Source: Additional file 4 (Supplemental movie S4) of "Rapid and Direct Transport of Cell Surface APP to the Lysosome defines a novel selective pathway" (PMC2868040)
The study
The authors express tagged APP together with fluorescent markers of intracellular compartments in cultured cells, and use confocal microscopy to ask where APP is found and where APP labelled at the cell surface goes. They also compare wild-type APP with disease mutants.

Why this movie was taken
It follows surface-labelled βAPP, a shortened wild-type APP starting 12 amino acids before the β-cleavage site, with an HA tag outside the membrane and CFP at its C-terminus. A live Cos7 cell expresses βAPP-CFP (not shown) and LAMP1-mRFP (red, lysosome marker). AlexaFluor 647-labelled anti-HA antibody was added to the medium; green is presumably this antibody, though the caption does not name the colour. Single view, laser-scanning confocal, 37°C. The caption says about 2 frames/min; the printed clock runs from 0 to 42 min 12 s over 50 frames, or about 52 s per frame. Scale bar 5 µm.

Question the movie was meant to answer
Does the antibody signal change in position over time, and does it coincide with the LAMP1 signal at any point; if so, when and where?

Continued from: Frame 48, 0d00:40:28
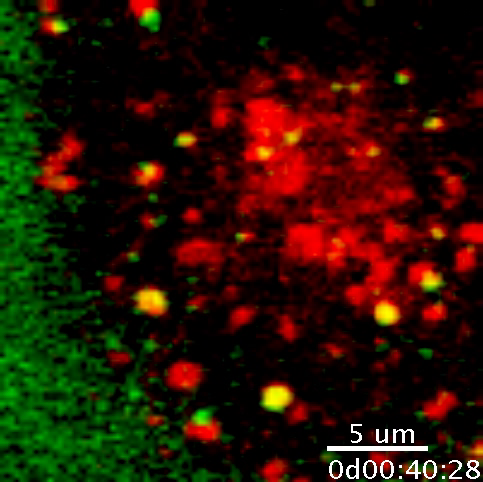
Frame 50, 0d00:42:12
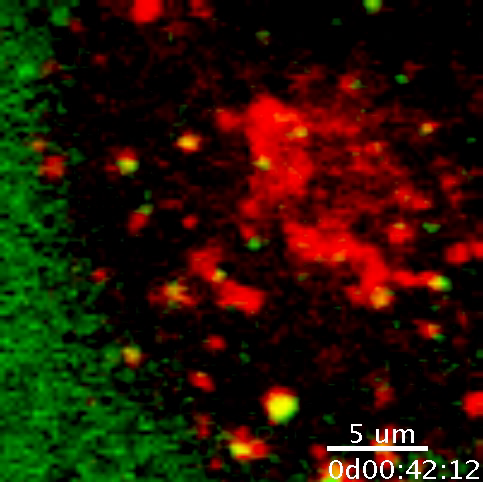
The cell ends the recording with antibody joined to many LAMP1 organelles, but mostly unevenly, so contact is better supported than complete content mixing. Of the three pairs that tightened by 40:28, the lower organelle keeps broad overlap through 42:12, with antibody swinging from one side to the other. Its antibody is now about 1.7 times what it was at 21:31–24:06, although the medium has become dimmer, which fits further delivery. The left-margin pair becomes off-centre, then dim and irregular. The patch below the cluster dims as it moves about 1 µm toward the cluster, so their shared tightening was not a lasting step.

Left of the cluster, a pair separates by over 1 µm at 41:20 and overlaps again by 42:12, as reversible contact would, if the partners are the same. Near the lower margin, abutting antibody overlaps LAMP1 while the pair moves about 2.4 µm, mostly along the margin rather than inward.

Two antibody spots persist within the cluster. Across the movie, antibody-LAMP1 association appears near the margin by about 8–11 minutes, then increasingly inland, consistent with surface βAPP reaching lysosomes. Luminal delivery stays unresolved, and most perinuclear LAMP1 remains antibody-poor.

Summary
In this Cos7 cell, surface βAPP probably carries anti-HA antibody into internal carriers, which then meet moving LAMP1 organelles. At time zero the antibody is almost entirely in the medium, with only faint internal flecks. LAMP1 organelles near the lower margin show convincing antibody association by about 8–11 min, and a compact double-positive organelle is present at 12:54. From about 15–17 min, association extends farther inland. The share of scattered LAMP1 organelles carrying antibody rises from about 2% in the first 8 min to about 20% at 17–21 min and 35–40% at the end. The cell edge advances until about 9–13 min, then draws back along its lower part. From about 21:31 a lower organelle, probably the same one, stays with antibody to the end; its antibody repeatedly shifts between overlap and one side, yet grows about 1.7-fold. A second pair, seen at the left margin from about 25:50, is carried to about 5 µm inside the edge. Other pairs separate and meet again within a minute. This fits docking, kiss-and-run or partial content exchange, as known for late endosomes and lysosomes (PMC5026700), better than complete mixing everywhere. In the perinuclear cluster, spots that hold from about 33 min raise antibody-positive LAMP1 area from about 0.1% to 5%, but most of the cluster remains antibody-poor.

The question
Yes, the antibody signal moves from almost entirely outside the cell at 0:00 to many internal puncta by 42:12, and many coincide with LAMP1. Credible overlap begins near the lower margin at 8:36–12:54, spreads inland by 17:13, and is strong at 24:06, 33:35 and 42:12. In the last 9 min about 59% of internal puncta have their peak on LAMP1, against about 25% when the puncta are shifted at random, so chance crossing does not explain it. Overlap in the medium haze at 0:00 is not good evidence, nor is a faint fleck: in the companion full-length APP movie, some LAMP1 bodies show signal in the antibody channel while none is visible in the medium. The movie answers the question of position and overlap clearly, but that of lysosomal delivery only partly. Single-plane resolution cannot separate lumen from docking, LAMP1 also marks late endosomes, and βAPP-CFP is not shown. Nor does it exclude fluid uptake or show which route the carriers took.

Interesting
1. Antibody often stays on one side of a LAMP1 organelle and swings around it, with offsets of about 0.5 µm on average and up to about 1 µm. This could mean a tethered carrier or a subdomain in a rotating lysosome. I am fairly confident of the offset, because it has no common direction and so is not a fixed channel shift; I am less sure of the cause, since movement between scans may contribute. Preloading lysosomes with dextran and imaging channels simultaneously at super-resolution would test for content mixing.

2. Scattered LAMP1 organelles load earlier and more than the perinuclear cluster (about 18% against 5% of LAMP1 area at the end) or the swollen organelle. They may simply meet carriers first, or differ in fusion competence. I am moderately confident, because crowding hides puncta. Measuring pH and cathepsin activity, and repositioning lysosomes through Arl8 or dynein, would separate these.

3. Antibody concentrates in a few very bright bodies about 1 µm across, large for ordinary endocytic vesicles. In SN56 cells, βAPP reaches lysosomes in carriers of this size by macropinocytosis, and adding anti-HA antibody tripled its delivery (PMC4501290). The same may happen here, so the label may drive part of the uptake it reports; repeated fusion of smaller endosomes is the alternative. Monovalent Fab or nanobody labelling, dextran in the medium, and cells lacking HA as a fluid-uptake control would test it.

